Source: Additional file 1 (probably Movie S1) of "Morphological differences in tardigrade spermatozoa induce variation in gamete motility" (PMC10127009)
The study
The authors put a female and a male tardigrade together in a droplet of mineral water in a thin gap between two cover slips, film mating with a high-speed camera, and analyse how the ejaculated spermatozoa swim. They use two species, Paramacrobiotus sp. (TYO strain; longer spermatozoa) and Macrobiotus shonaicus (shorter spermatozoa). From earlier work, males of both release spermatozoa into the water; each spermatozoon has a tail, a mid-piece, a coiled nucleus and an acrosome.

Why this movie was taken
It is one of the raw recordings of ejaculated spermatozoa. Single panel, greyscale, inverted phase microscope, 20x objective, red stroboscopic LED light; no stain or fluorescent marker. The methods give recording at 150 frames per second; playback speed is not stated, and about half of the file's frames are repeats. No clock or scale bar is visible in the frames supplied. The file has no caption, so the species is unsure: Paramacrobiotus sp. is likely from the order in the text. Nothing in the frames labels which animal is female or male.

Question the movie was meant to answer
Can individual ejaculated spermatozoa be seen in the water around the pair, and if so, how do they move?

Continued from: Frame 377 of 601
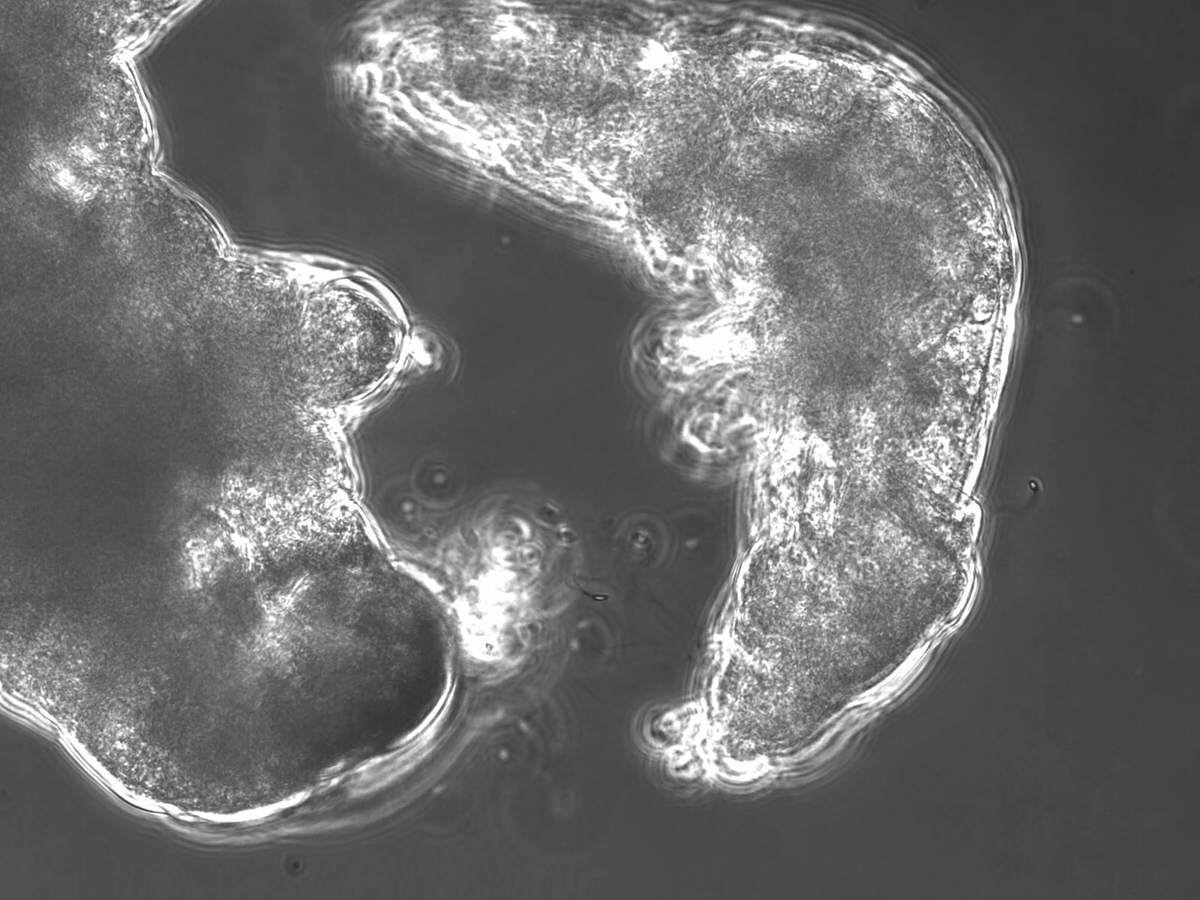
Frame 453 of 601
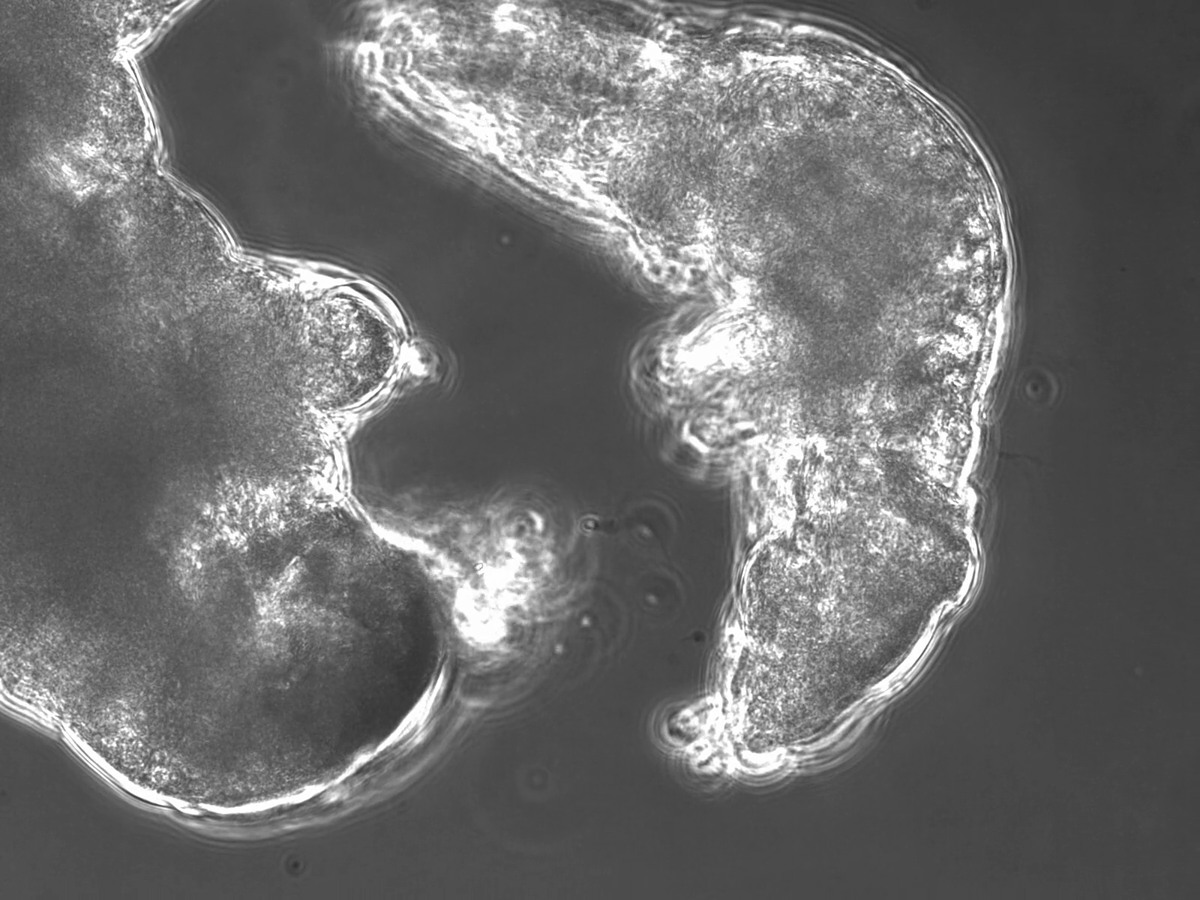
Two spermatozoa change course in the channel and head for the partner's bright leg. The cell that had just turned toward the male soon turns again: its head advances to the leg, tail trailing toward the male, and passes into the bright tissue. Small heads appear farther along the leg late in the interval, possibly including this cell. The second cell holds station with its head pointing along the male's body and its tail stretched out behind. The tail then curls, the head swings round and the cell becomes compact and partly blurred, before facing her and closing on the leg. Tail bending probably makes both turns. The nearby blurred bodies shift differently, which argues against a shared current.

On the male's far flank, the tailed cell I described as heading away instead turns back: its head meets his cuticle and stays there with the tail sweeping in open water, until mainly the filament shows. A separate blurred body lies farther out. Surfaces of both animals thus hold sperm, so reaching the partner does not establish attraction. Fewer sperm stay visible around her leg, through dispersal or loss of focus. Both animals nearly hold their posture, with no new release or entry visible.

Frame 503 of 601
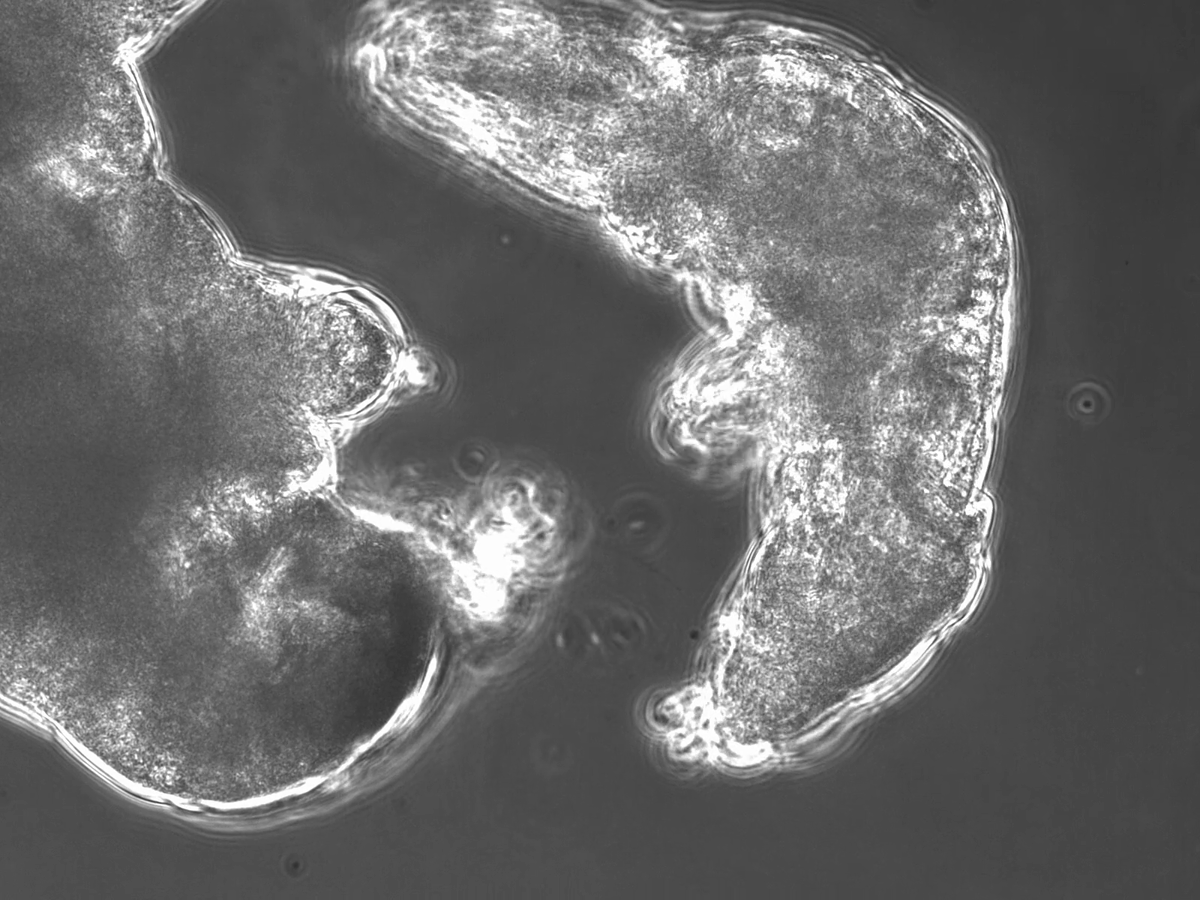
One spermatozoon completes the approach noted earlier and passes onto the partner's bright leg. Its head crosses the outer rim with the tail trailing toward the male, then becomes hard to follow; a small elongated head later appears farther in, nearer her body, probably the same cell. Another head had already shifted along the leg toward its base. A beating tail could keep a head against the cuticle and slide it along. In bull sperm, cells gather and swim along walls and corners of plain channels (PMC4876399), so this need not be attraction. Three other cells gather loosely in the channel beyond the leg, while a blurred one nearby barely moves. Such unequal motion again favors self-propulsion over a shared flow.

The male meanwhile shifts slowly: his outer flank bulges outward, his rear tip moves toward the partner and a leg on his inner side swings rearward, probably through trunk and leg muscle contraction. On his far side, the tailed cell's head reappears at the cuticle, then its filament fades from view. A different, blurred body farther out moves into open water faster than the wall shifts. No new release or entry into the body is visible.

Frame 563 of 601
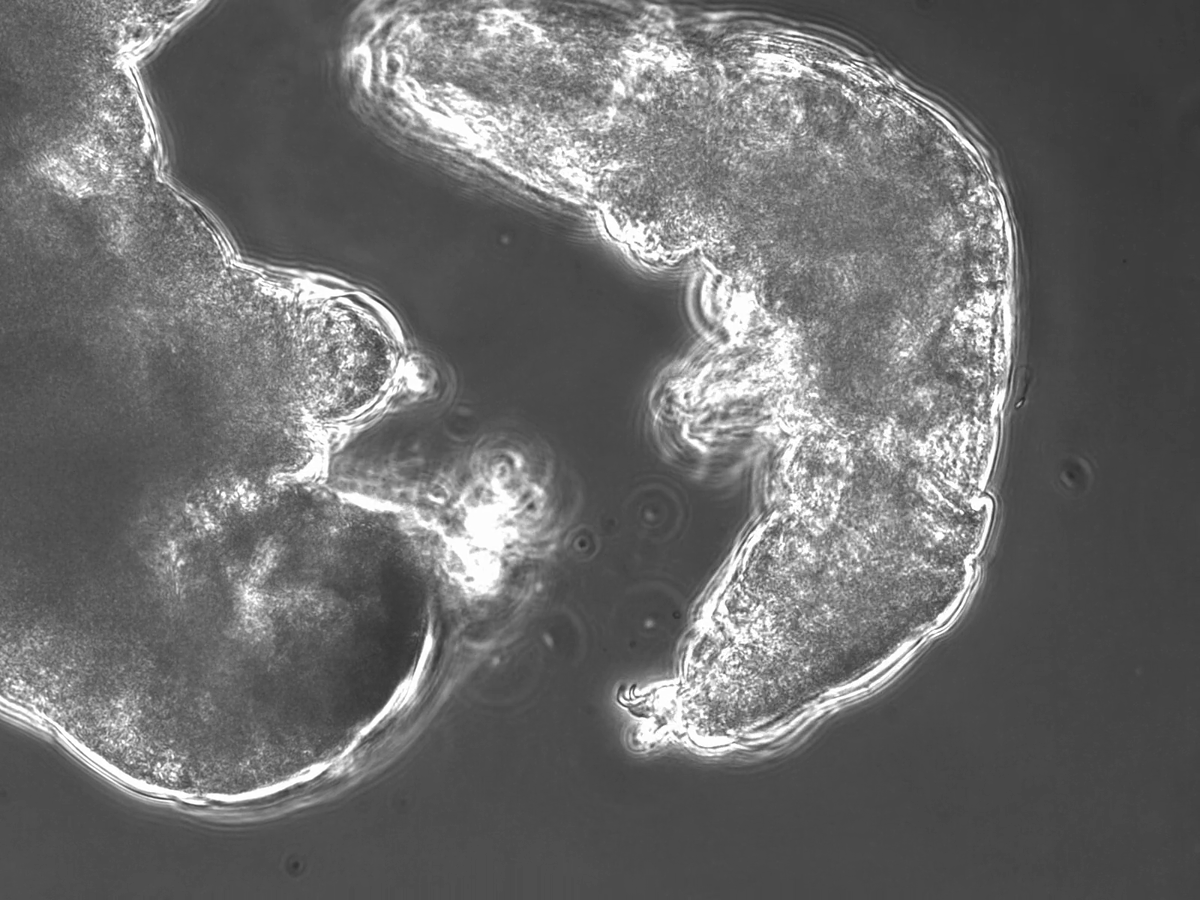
The male's rear end curls back toward his partner, narrowing the channel again without releasing more sperm. His hind region slides steadily inward while the wall ahead of his legs bulges into the enclosed water. That fits shortening of longitudinal muscles on the inner side, with body-cavity fluid displaced into the slack wall. Claws sharpen on his hind leg, whereas the partner's texture changes little, so the leg probably moved in depth. Whether he is re-engaging with her is unclear.

On the partner's leg, the small head seen farther in keeps turning as it works toward the base of the leg, then is lost against the bright tissue. The loose trio beyond her leg has broken up. One cell in the channel appears as a compact body, then lies side-on with its head toward her leg and tail trailing toward the male. It ends as a small ringed spot nearer the leg, perhaps tilted head-on. A blurred neighbour creeps the opposite way, again favouring self-propulsion.

On the male's far side, a small head reappears at his cuticle and by the end shows a looped tail, so it is a sperm, possibly the one that lingered there before. The separate blurred body farther out drifts slowly along his flank. No entry is visible.

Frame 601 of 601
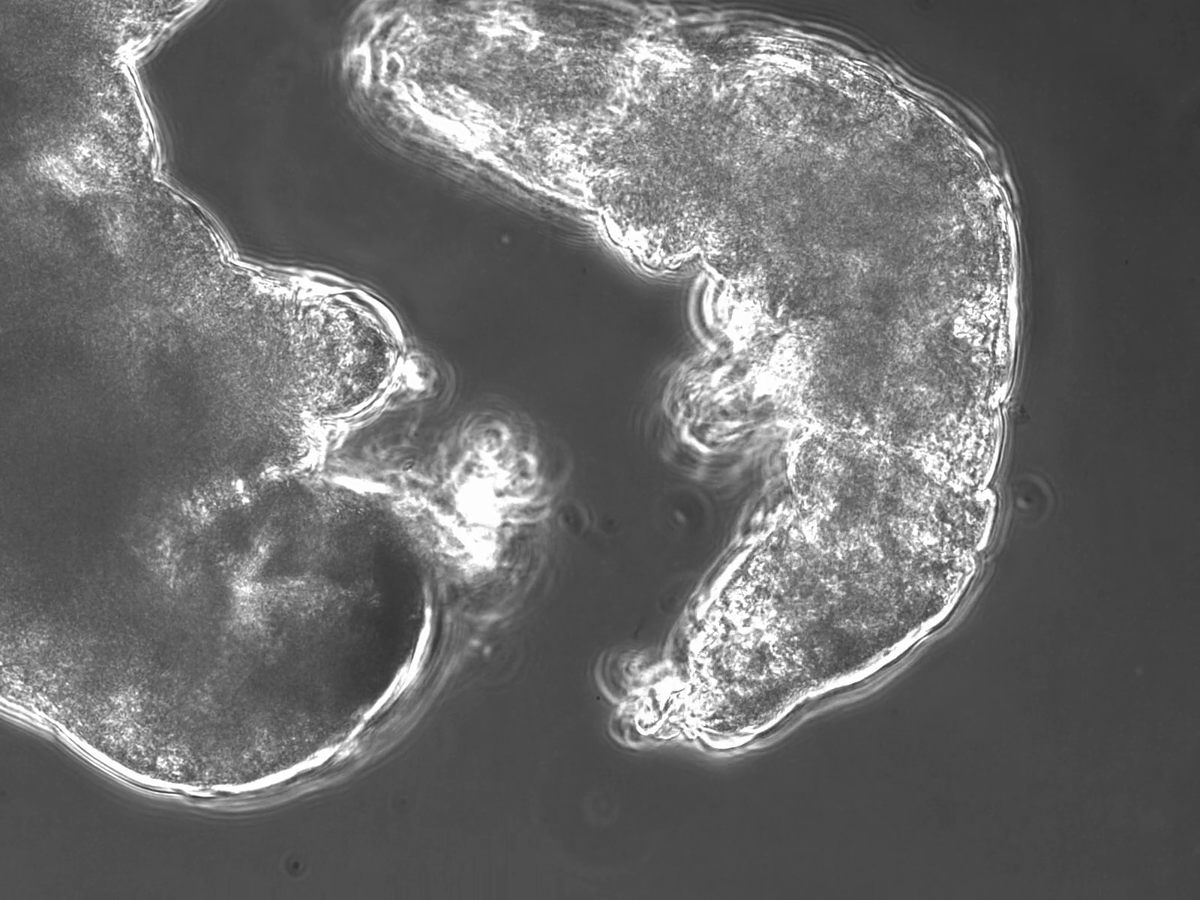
Sperm keep working along both animals' surfaces to the end of the recording, still without a visible entry. A small body, probably a sperm head, passes in and out of focus as it moves into the recess between the partner's two protrusions, toward the body wall. Two blurred cells in the channel draw together, circle closely and shift side by side to her flank. The cell by her bright leg holds station, changing from a ringed spot to an elongated body angled toward the male and back, as expected of a beating cell tilting in place. A neighbour creeps toward the male. On his far flank the looped tail keeps changing shape against his cuticle, and the blurred body farther out comes back toward it, so headings stay mixed.

The male's hind claws swing and leave focus while his rear edges slightly closer to her, probably as leg and trunk muscles contract; no new release is visible.

Individual sperm are therefore resolvable and probably self-propelled by their beating tails, but guidance and fertilisation remain unshown.

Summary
In this system, external release places sperm in water that they must cross to reach the partner. At frame 1 the bent animal, probably the male, lies with one end against its partner, and a sperm-like body is already beside the contact. A tailed spermatozoon lies in the gap by frame 41 and a second shows its tail by frame 81, as he draws that end away. By frame 157 his outer wall has creased, his rear has narrowed and about ten sperm are clustered beside it. Muscle contraction may help expel them, probably through the cloaca, although no opening was resolved. In a companion recording from the study, a bent animal sheds a larger mass from the same place. By frame 231 the cluster had fanned into about fifteen tailed cells, which dispersed by frame 273. Cells reached the partner's bright leg by frames 317–343, 391–411 and 455–475, and heads shifted along it toward its base by frame 527. His rear curls back toward the partner by frames 563–601 without visible new release. No entry or fertilisation was seen. Because playback speed is unknown and many frames are repeats, these frame numbers cannot be converted to seconds.

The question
The movie answers the question largely. Individual ejaculated sperm can clearly be seen, with heads and thin tails, from frame 41 onward and best in the fan after frame 157 and in the channel at frames 341–413. They are probably self-propelled, usually head first with the tail trailing. One cell's tail bowed and straightened about four times between frames 349 and 373 as its head moved toward the partner, then the cell reversed. Cells also turn, hold station and advance independently while blurred neighbours move differently. Beat rate, true speeds and lasting cell identities could not be obtained, partly because cells left focus. Mixed headings, and lingering at the male's cuticle as well as the partner's, give no evidence of guidance here, although some targeted movement toward the female's cloaca has been reported in other tardigrade work (PMC9201749).

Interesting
1. Release may occur in more than one batch. Tailed sperm were free by frame 41, well before the cluster at frame 157. Confidence is moderate to low, since the earlier cells could come from a hidden site or a previous mating. Continuous recording from first contact, focused on the male's opening, would test this.

2. Sperm turn nearly on the spot through strong tail bending (frames 371–393 and 413–435). This could let them search near the partner instead of swimming past. Confidence is moderate for turning and low for its function. Faster, higher-magnification tracking of single sperm, with and without a female, would test it.

3. Sperm linger at cuticle of both animals: the partner's flank (frames 245–281) and leg (frames 317–343 and 455–527), the male's inner wall (frames 273–317) and his far flank (frames 425–489 and 521–601). Surface trapping, as known for bull sperm at walls and corners (PMC4876399), rather than attraction, could hold them. Confidence is moderate for lingering and low for the cause. Comparing residence times on females, males and inert surfaces, including in female-conditioned water, would separate these explanations.

